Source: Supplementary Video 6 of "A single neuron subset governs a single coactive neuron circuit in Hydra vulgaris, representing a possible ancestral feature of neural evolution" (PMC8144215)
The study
The authors make transgenic Hydra vulgaris (strain AEP) that express a calcium sensor in neuron subsets defined by the neuropeptide gene Hym-176A or its paralogs, and use calcium imaging to ask what each subset does.

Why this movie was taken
It is a higher-magnification view of part of a Hym-176A::GCaMP recording, used to follow individual neurons. The sensor, GCaMP6s, is under the control of Hym-176A regulatory regions and labels a neuron subset in the peduncle (the lower, foot end of the body). Single greyscale panel; a neuron is brighter when its calcium rises. The living animal is held between two glass slides with a 0.1 mm spacer and filmed with a fluorescence dissection microscope; no drug treatment is stated. Recording was at 30 ms per frame and playback is real-time; many frames in the file appear to be duplicates. No clock or scale bar is printed.

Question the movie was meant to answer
How does the activity of individual labelled neurons change over time, how do the neurons compare with one another, and is there any relation to movement of the animal?

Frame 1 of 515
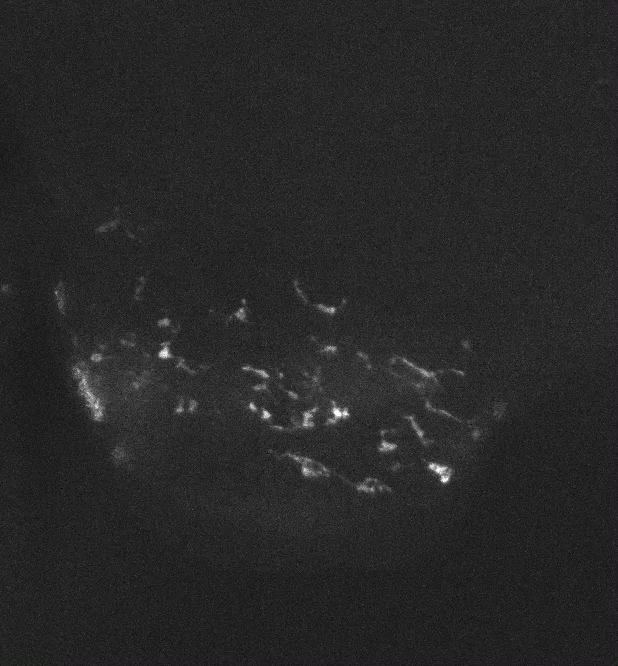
The Hym-176A neurons form part of the diffuse nerve net in the peduncle, the narrow stalk above Hydra's foot. Here they appear as scattered small cell bodies with one to a few thin neurites, some running close to neighbouring cells, within a band that ends before a rounded, nearly dark margin, probably the basal disc. Hydra has no separate muscle tissue. From other work, its epithelial cells carry the contractile fibres, lengthwise in the ectoderm and circular in the endoderm, and Hym-176 peptide makes the ectodermal muscle of the peduncle contract. These neurons are therefore good candidates for driving local shortening or bending. When a neuron fires, calcium enters through voltage-gated channels and GCaMP6s brightens quickly, then fades more slowly as calcium is cleared. The recording can test whether the cells fire together or independently, and whether tissue movement follows.

At this moment many cell bodies and some neurites are visible but unequally bright, from strong compact somata to barely detectable ones. One frame cannot separate resting calcium from activity, because sensor expression and focal depth also differ between cells; the bright strip along one flank may be neurons seen edge-on through the body wall. I therefore take this as the reference state, with firing and contraction still undetermined.

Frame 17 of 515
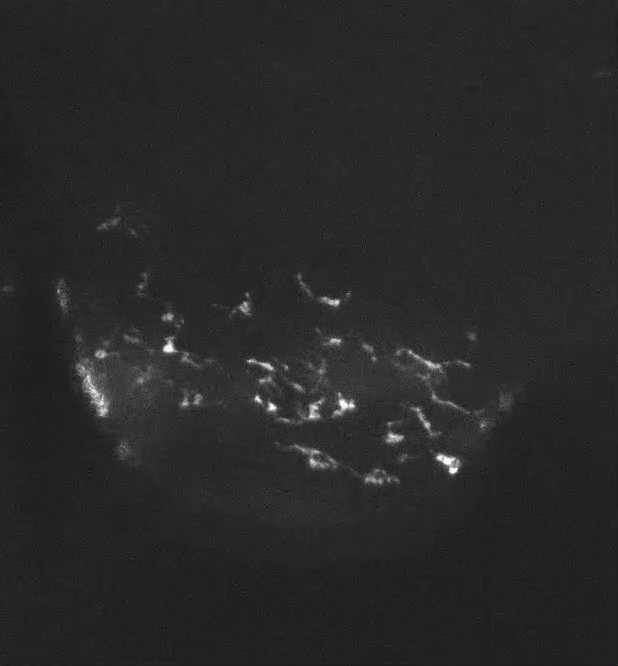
The Hym-176A neurons fire together in this interval. From about frame 8 the calcium signal climbs in every cell I can follow, in both flanks, the central cluster, the foot-end soma and the faint cells toward the body column. The typical gain is a little over a quarter within 0.3 s. The cells rise within a few frames of one another with no visible sweep across the net, and the dark surround stays level, so a lamp change is not the cause. A shared input or direct coupling would do this. In other work, peduncle neurons carry innexin-2 gap junctions that could let them fire in step (PMC3882753). Brighter cells stay brighter, so the ranking probably reflects sensor level and depth.

The peduncle was already turning and drifting toward the body column, so the burst did not start that sway. About a tenth of a second after the calcium begins to rise, however, the rows start to close and the flanks start to spread, each by less than one percent so far, and the foot-end cells move fastest. That fits ectodermal muscle beginning to shorten the stalk with the burst, although muscle activity itself is not reported here.

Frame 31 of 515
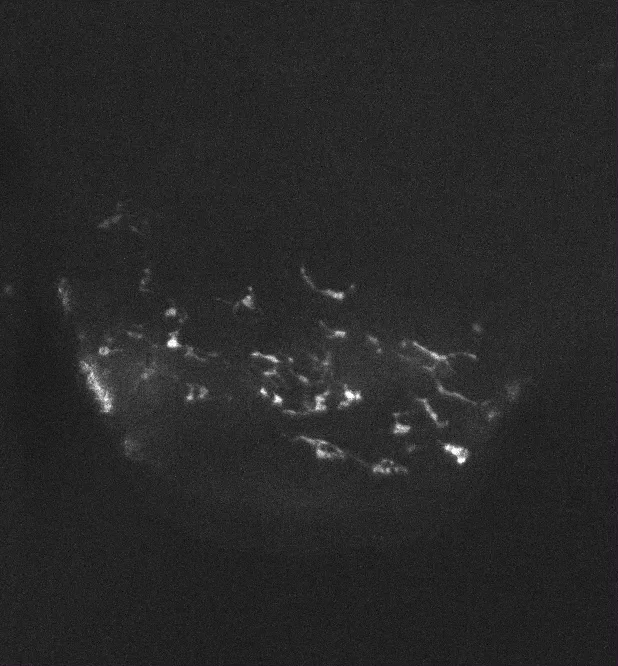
The Hym-176A neurons hold a shared calcium plateau and then begin to clear it. The signal stays near its peak for the first few frames and has slipped only slightly by the end, in step across the central cluster, the foot-end soma, the flanks and the faint column-side cells. A fast joint rise followed by this slower joint fall is what GCaMP6s should show after one synchronous burst.

Meanwhile the peduncle shortens. The labelled rows close by a further 1.4 percent along the body axis and the two flanks move apart by nearly one percent, with the foot-end cells travelling fastest toward the body column. Shortening with widening is the shape change expected when longitudinal ectodermal muscle contracts around a roughly constant volume, and it is too well matched to the burst to be explained by sway alone. The slow turn of about one degree continues through it and had begun before the burst, so that component probably has another cause, such as one-sided muscle tone or passive movement.

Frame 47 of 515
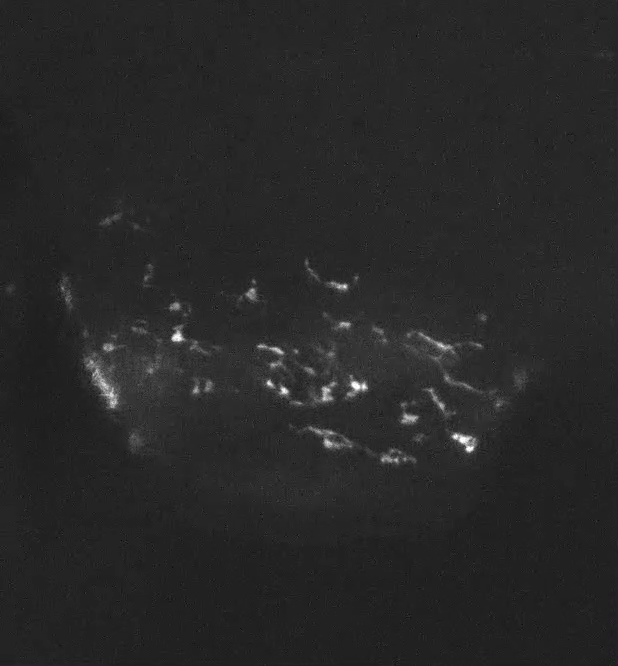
The Hym-176A neurons are clearing calcium together. About half of the gain from the burst is gone by the end of this interval, and the fall is smooth and shared across the net, so the cells differ in brightness but hardly in timing. No new rise interrupts it.

The peduncle is still shortening, but more slowly: the rows close by just under one percent and the flanks spread by about half a percent. The foot-end cells continue to move faster toward the body column than the central ones, as they would if the stalk were being drawn up from the foot. The effect of the burst on the tissue therefore lasts at least a second, and fades with the calcium signal. This could be ectodermal muscle relaxing as neural drive or peptide release declines, although a one-time correspondence cannot show cause. A slow turn of about one degree goes on underneath, with the flank opposite the bright strip moving farthest, and it does not change sharply with the calcium signal.

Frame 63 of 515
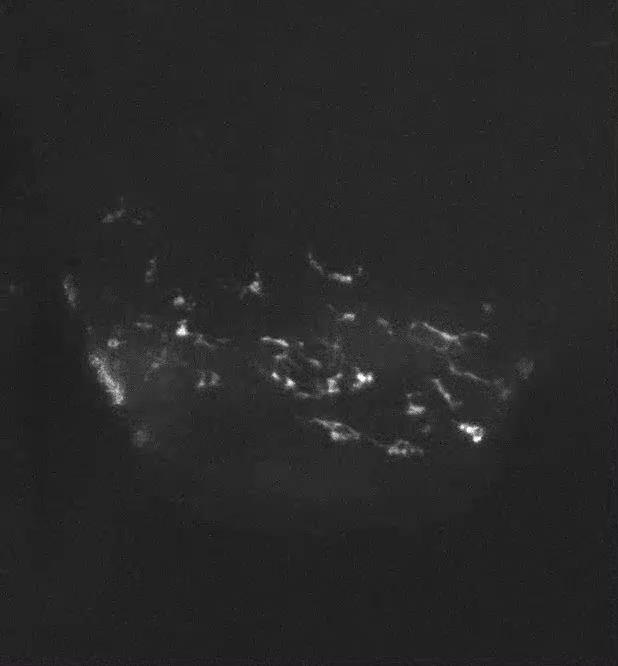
The Hym-176A neurons finish returning to their level before the burst. The signal drops from about a tenth above that level to almost level with it, together in somata, neurites and the bright flank. The softer neurites at the end are therefore part of a shared calcium decline, not only a loss of focus. No new burst begins.

The shortening stops as the calcium runs out: row spacing changes by only about a tenth of a percent and the flanks stay almost the same distance apart. What remains is the slow turn, near one degree, with shifts that grow toward the foot and toward the flank opposite the bright strip. With the net quiet, this leftover movement cannot be credited to a burst. It is probably one-sided muscle tone, drift between the slides or a bend higher in the column. The contrast is useful: the turning persists whether or not the neurons are active, while the change in length appeared with the burst and ended with it.

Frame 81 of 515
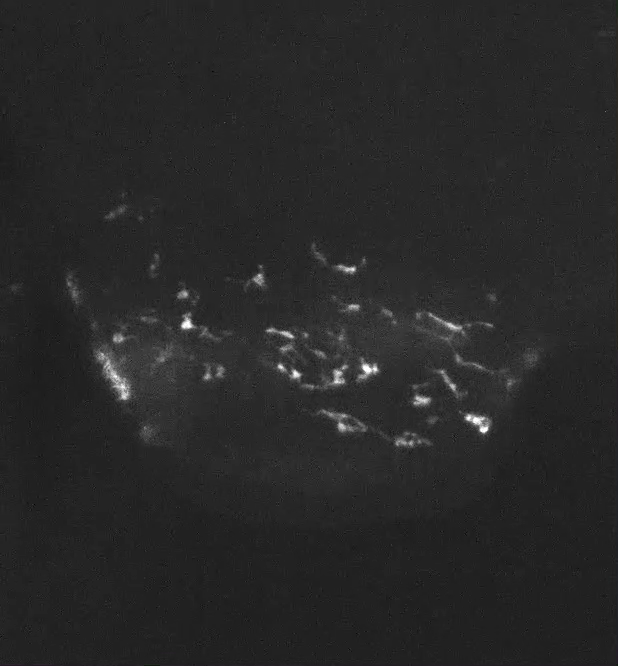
The Hym-176A neurons fire a second synchronous burst near the end of this interval. Calcium first settles slightly below its starting level, then from about frame 76 rises in all the cells I can follow, reaching roughly a fifth above that trough by frame 81. Tissue haze brightens around the labelled cells while the empty field stays level, so this is firing rather than grain. The two bursts start about 2 s apart, and the brightness order of the cells is kept.

Before the burst the peduncle had begun to lengthen very slightly, by a few tenths of a percent, as if the muscle shortened by the first burst were relaxing. Within about a tenth of a second of the calcium rise this lengthening stalls and the rows begin to close. The same order, calcium first and then shortening, has now occurred twice, which makes chance agreement less likely. The slow turn continues without a jump. These neurons could be driving the ectodermal muscle, or both could follow another part of the contraction circuit that carries no sensor here.

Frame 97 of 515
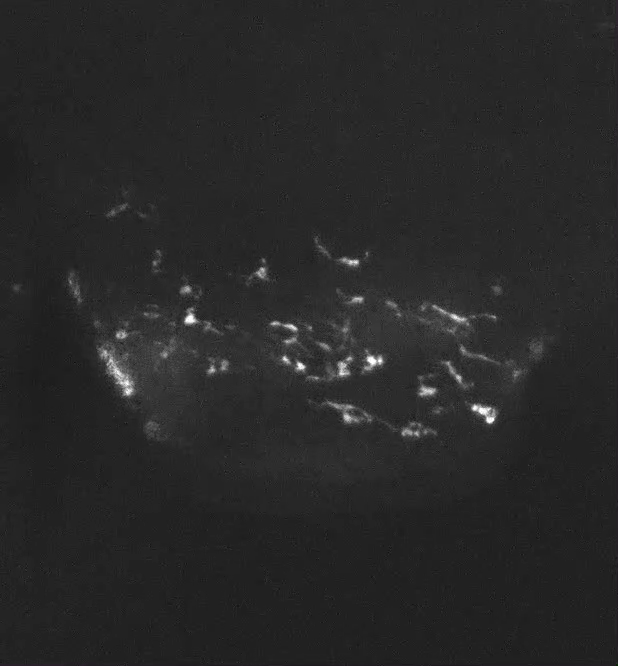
The Hym-176A burst peaks and starts to fade. Calcium reaches about a third above its level before the burst near frame 88, in somata and neurites alike, and has begun its slow shared decline by the end. The clearer neurites are therefore part of the calcium rise.

The peduncle shortens again as this happens. The rows close by 1.3 percent and the flanks move apart by about half a percent or more, while the foot-end cells speed up toward the body column and the column-side cells do not. The foot being drawn up, rather than the column being pushed down, is what contraction of longitudinal ectodermal muscle in the peduncle should produce. In other work, Hym-176 peptide contracts this muscle (PMC7266959), and peduncle neurons of the contraction-burst circuit are active during contractions (PMC11452936). The shortening is mild, perhaps because the animal is already contracted, and the movie cannot tell direct drive from a shared command. The slow turn continues, at a little under one degree.

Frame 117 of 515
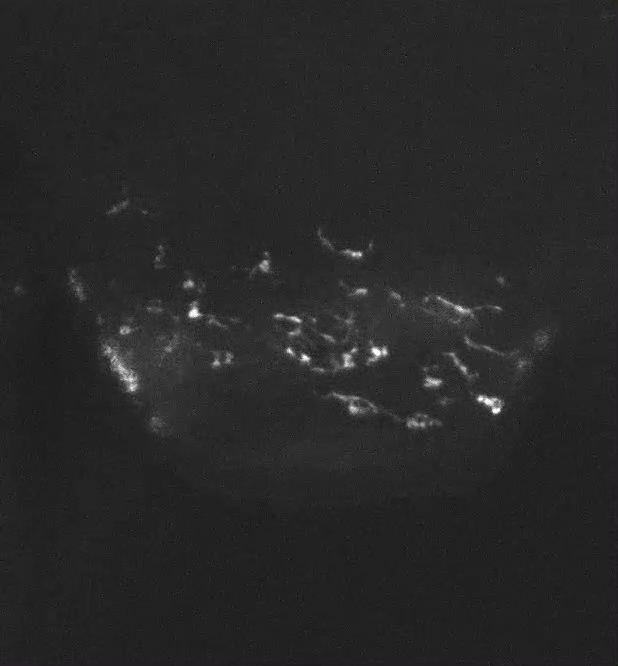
The Hym-176A neurons are clearing calcium from their burst, smoothly and together, losing roughly a tenth of their signal. Thinning of faint column-side processes is part of this shared fall. No cell fires on its own during the decline, so the set behaves as one unit.

Shortening of the peduncle is running down at the same time. The rows still close by about half a percent, mostly early in the interval, and the flanks spread only slightly, by a few tenths of a percent. Foot-end cells slow until they travel at nearly the same rate as the column-side cells. Ectodermal muscle is probably losing the extra tension that followed the burst. The turn also slows, to about half a degree, with travel still larger on the flank opposite the bright strip. It therefore remains a separate, slower movement, perhaps from one-sided tone or passive sway.

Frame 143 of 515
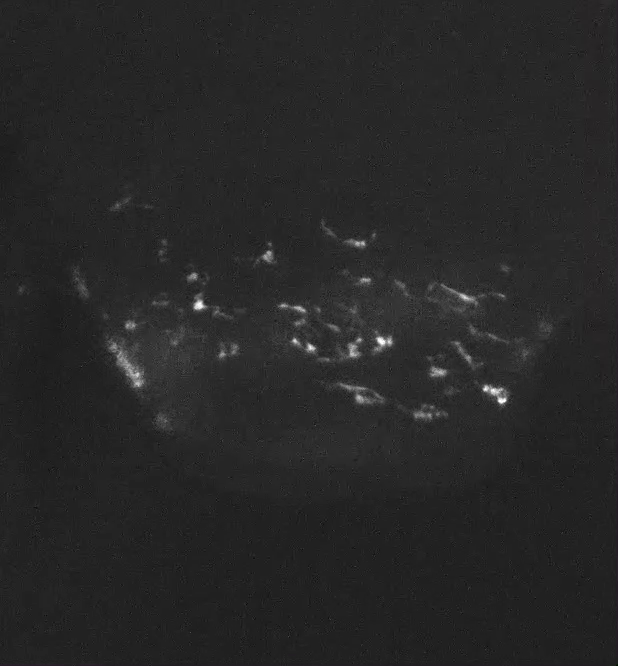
The Hym-176A neurons reach the end of their calcium decline, losing about 15 percent more signal and falling slightly below their level at the start of the movie. Softer neurites and flank cells fade with the rest, so this is shared calcium clearing, with some focus change possible. No new burst begins.

With the net quiet, the peduncle changes from shortening to lengthening. Row spacing is steady at first, then opens by about one percent, as the foot-end cells slow while the column-side cells keep their pace. This is probably the ectodermal muscle relaxing after the burst, with the internal fluid and circular endodermal muscle pushing the stalk back out, although tilt of the curved wall could add to it. The turn continues at under one degree. Elongation therefore starts only after the calcium from the burst has largely gone, the opposite of what would be expected if these neurons drove elongation.

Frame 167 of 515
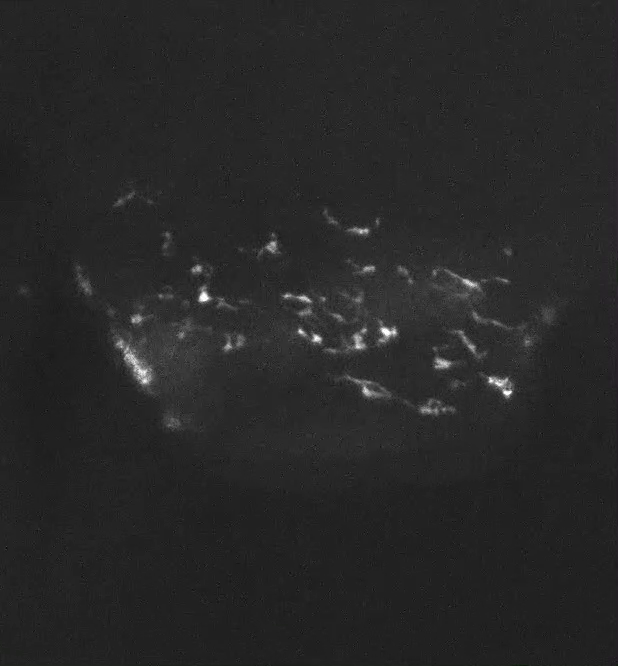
The Hym-176A neurons fire a third synchronous burst after a stretch of silence in which the peduncle lengthened. Calcium keeps falling until about frame 160, then rises sharply in every cell I can follow, by nearly a third by frame 167, in the central cluster, the foot-end soma, the paired cells near the disc and both flanks. The empty surround hardly changes. Its onset comes about 2.6 s after the last one.

Until the burst the rows were opening ever faster, up to about eight percent per second, and the flanks drew in slightly. Within a little over a tenth of a second of the calcium rise this lengthening loses half its speed, and by frame 167 it has almost stopped, leaving a net gain of four to five percent for the interval. The burst therefore acts here as a brake: it probably adds ectodermal tension against a stalk that is relaxing and being pushed out. The lengthening came before the burst, so the neurons did not start it, but they may have ended it. A shared command to neurons and muscle would look the same.

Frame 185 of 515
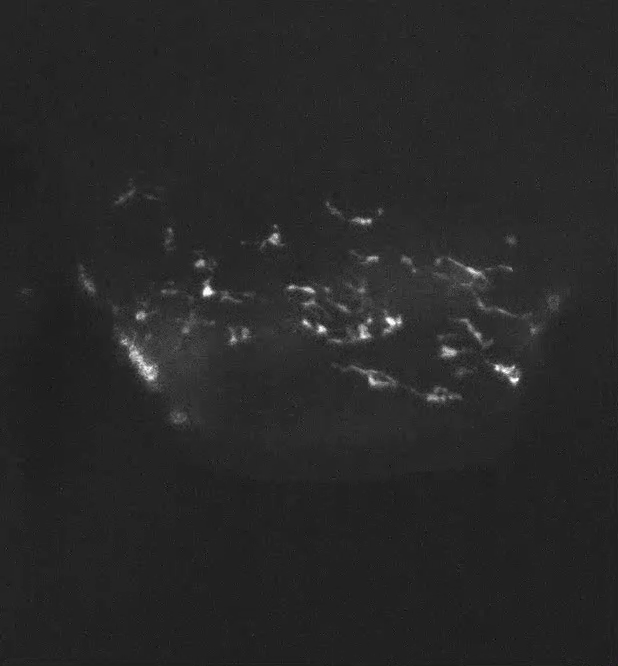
The Hym-176A burst reaches its peak, about two fifths above its starting trough, near frame 173, then begins its slow shared fall. The rise seen at the end of the last interval therefore persisted and grew, as a real synchronous burst should, and the brightness order of the cells is unchanged.

The peduncle stops lengthening and shortens a little, by about half a percent, while the flanks spread by a few tenths of a percent. The clearest effect is at the foot: its cells surge toward the body column at about three times their speed just before the burst, and the lowest bright-flank cell, which had been slipping toward the disc, reverses. Cells nearest the body column hardly change speed. The foot end is being drawn up, which fits contraction of longitudinal ectodermal muscle within the peduncle better than passive sway. The turn also runs a little faster, about one degree over the interval, perhaps because the pull is stronger on one side.

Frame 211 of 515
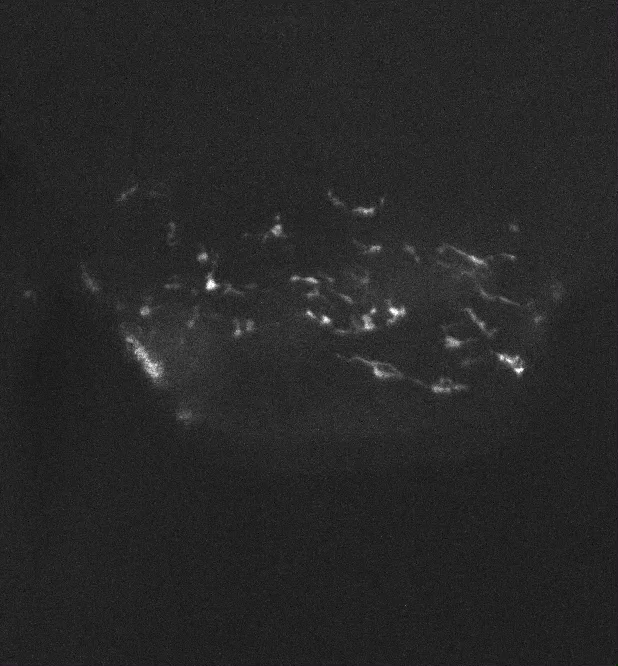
The Hym-176A neurons clear calcium together, losing over a tenth of their signal in a smooth fall. Fainter neurites and flank cells are mainly this shared decline, although coarse grain at the last frame exaggerates it. No cell breaks away with its own rise.

The peduncle passes from being held to lengthening again. Foot-end cells, which had been moving fast toward the body column, slow steadily, while the cells nearest the column keep their pace, so the rows reopen by about one percent, mostly late in the interval. The flanks stay about the same distance apart. The ectodermal muscle is probably giving up the tension added at the burst, letting internal pressure and circular endodermal tone extend the stalk. The slow turn continues at about one degree. As before, lengthening returns only when the calcium signal has fallen well below its peak.

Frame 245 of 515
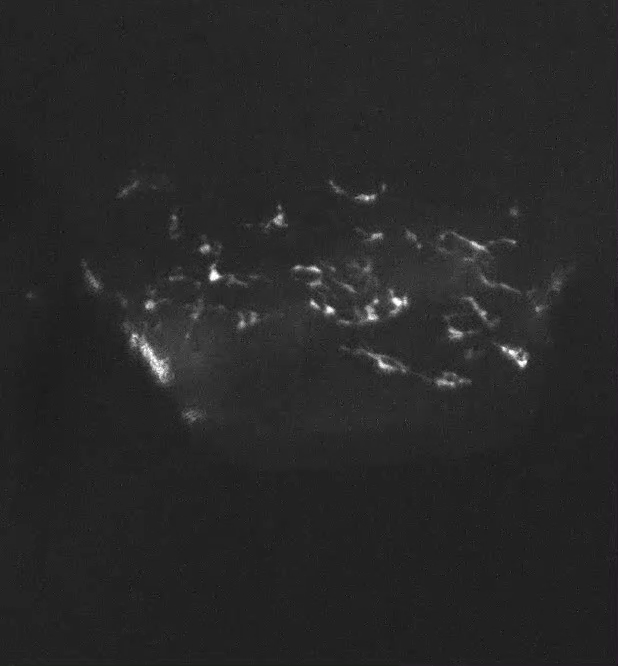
The peduncle lengthens until its Hym-176A neurons fire a fourth synchronous burst, and then it stops. For the first half of the interval calcium keeps falling and the rows open by about four percent, reaching about eight percent per second, while the foot-end cells come almost to rest. From about frame 229 every cell that can be read brightens, nearly all by more than a tenth and typically by over a third, peaking near frame 239. This is about 2 s after the previous burst began. The clearer flanks and neurites are part of this shared rise.

Lengthening loses half its speed about a tenth of a second after the calcium rise begins and is gone by about a quarter of a second. Foot-end cells then start moving toward the body column again. The stretch is thus confined to the silent gap, and the burst ends it, probably by renewed tension in ectodermal muscle. Tilt of the curved wall would not be expected to start and stop in step with calcium. Whether these neurons command the muscle or fire along with the cells that do is not shown here.

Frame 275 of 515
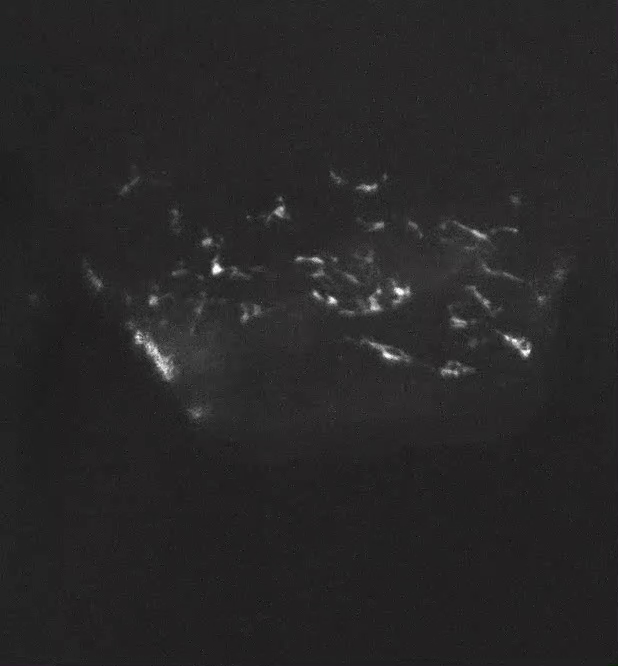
The Hym-176A neurons clear calcium from their burst and the peduncle is held at constant length. The signal falls by nearly a fifth, smoothly and in all parts of the net, so the softer processes and flank cells are following a real preceding peak.

Row spacing dips by less than half a percent and then recovers, leaving no net change, and the flanks also keep their distance. Foot-end cells at first travel toward the body column faster than the rest and then slow, which is the trace left by the pull. The burst therefore did little more than cancel the lengthening for about a second. Ectodermal tension and the pressure or circular endodermal tone that extends the stalk are probably near balance here. A slow turn of about one degree continues in even steps and swings the foot toward the opposite flank. It does not stop and start like the change in length, so one-sided muscle tone or passive sway remains its likelier cause.

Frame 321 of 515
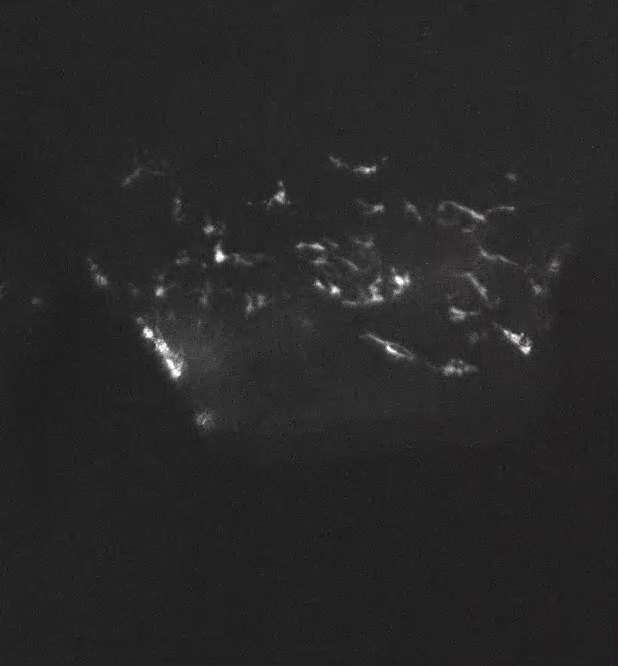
The peduncle makes its longest stretch so far while the Hym-176A neurons are silent, and a fifth synchronous burst then ends it. Calcium falls to its lowest level yet by about frame 313. Over the same time the rows open by nearly nine percent, at up to eight percent per second, the flanks draw in by about two percent, and the lowest bright-flank cell slips toward the disc. Lengthening with narrowing fits relaxing ectodermal muscle with circular endodermal tone pushing fluid along the stalk.

From about frame 314 nearly all the cells brighten together, by over a quarter by frame 321, about 2.6 s after the last burst began. The stronger spots along the bright flank belong to this shared rise. The lengthening halves in speed within about 0.15 s and has stopped by about 0.2 s. The stretch was already under way, so the burst did not start it. What the burst does is stop it, as would be expected if these neurons, or the circuit they belong to, switch ectodermal tension back on.

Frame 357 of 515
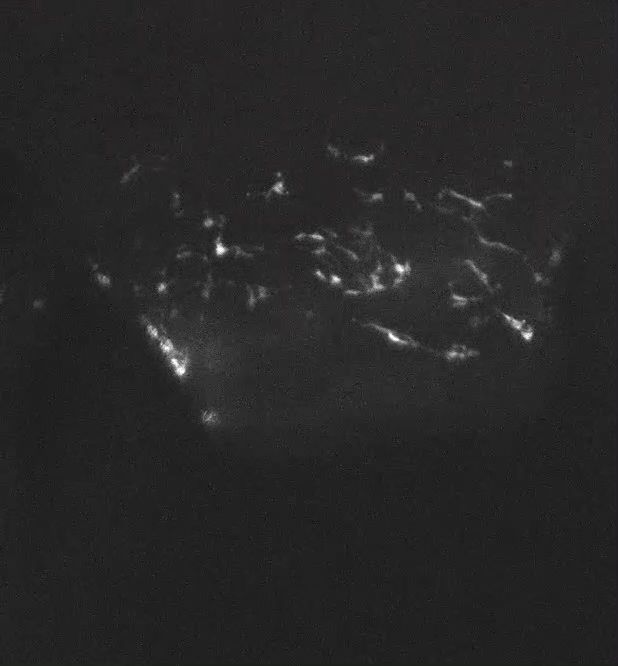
The Hym-176A burst peaks early in this interval, about a third above its trough, and then fades together across the net. The spots along the bright flank strengthen and soften with the other cells, so they are part of the same event.

The burst holds the peduncle and shortens it slightly. Foot-end cells, which had been almost still, surge toward the body column and then slow again as calcium falls. The rows close by about one percent and stay closed for roughly a second, with a net loss of just under one percent. Cells nearest the column keep a nearly even pace throughout, so the change in length comes from the foot end being drawn up. This matches contraction of longitudinal ectodermal muscle in the stalk. The flanks hardly spread, and near the bright strip they still draw in slightly, so relaxation or rolling may be continuing on that side. The turn is a little faster than before, at over one degree, perhaps because the pull is uneven between flanks.

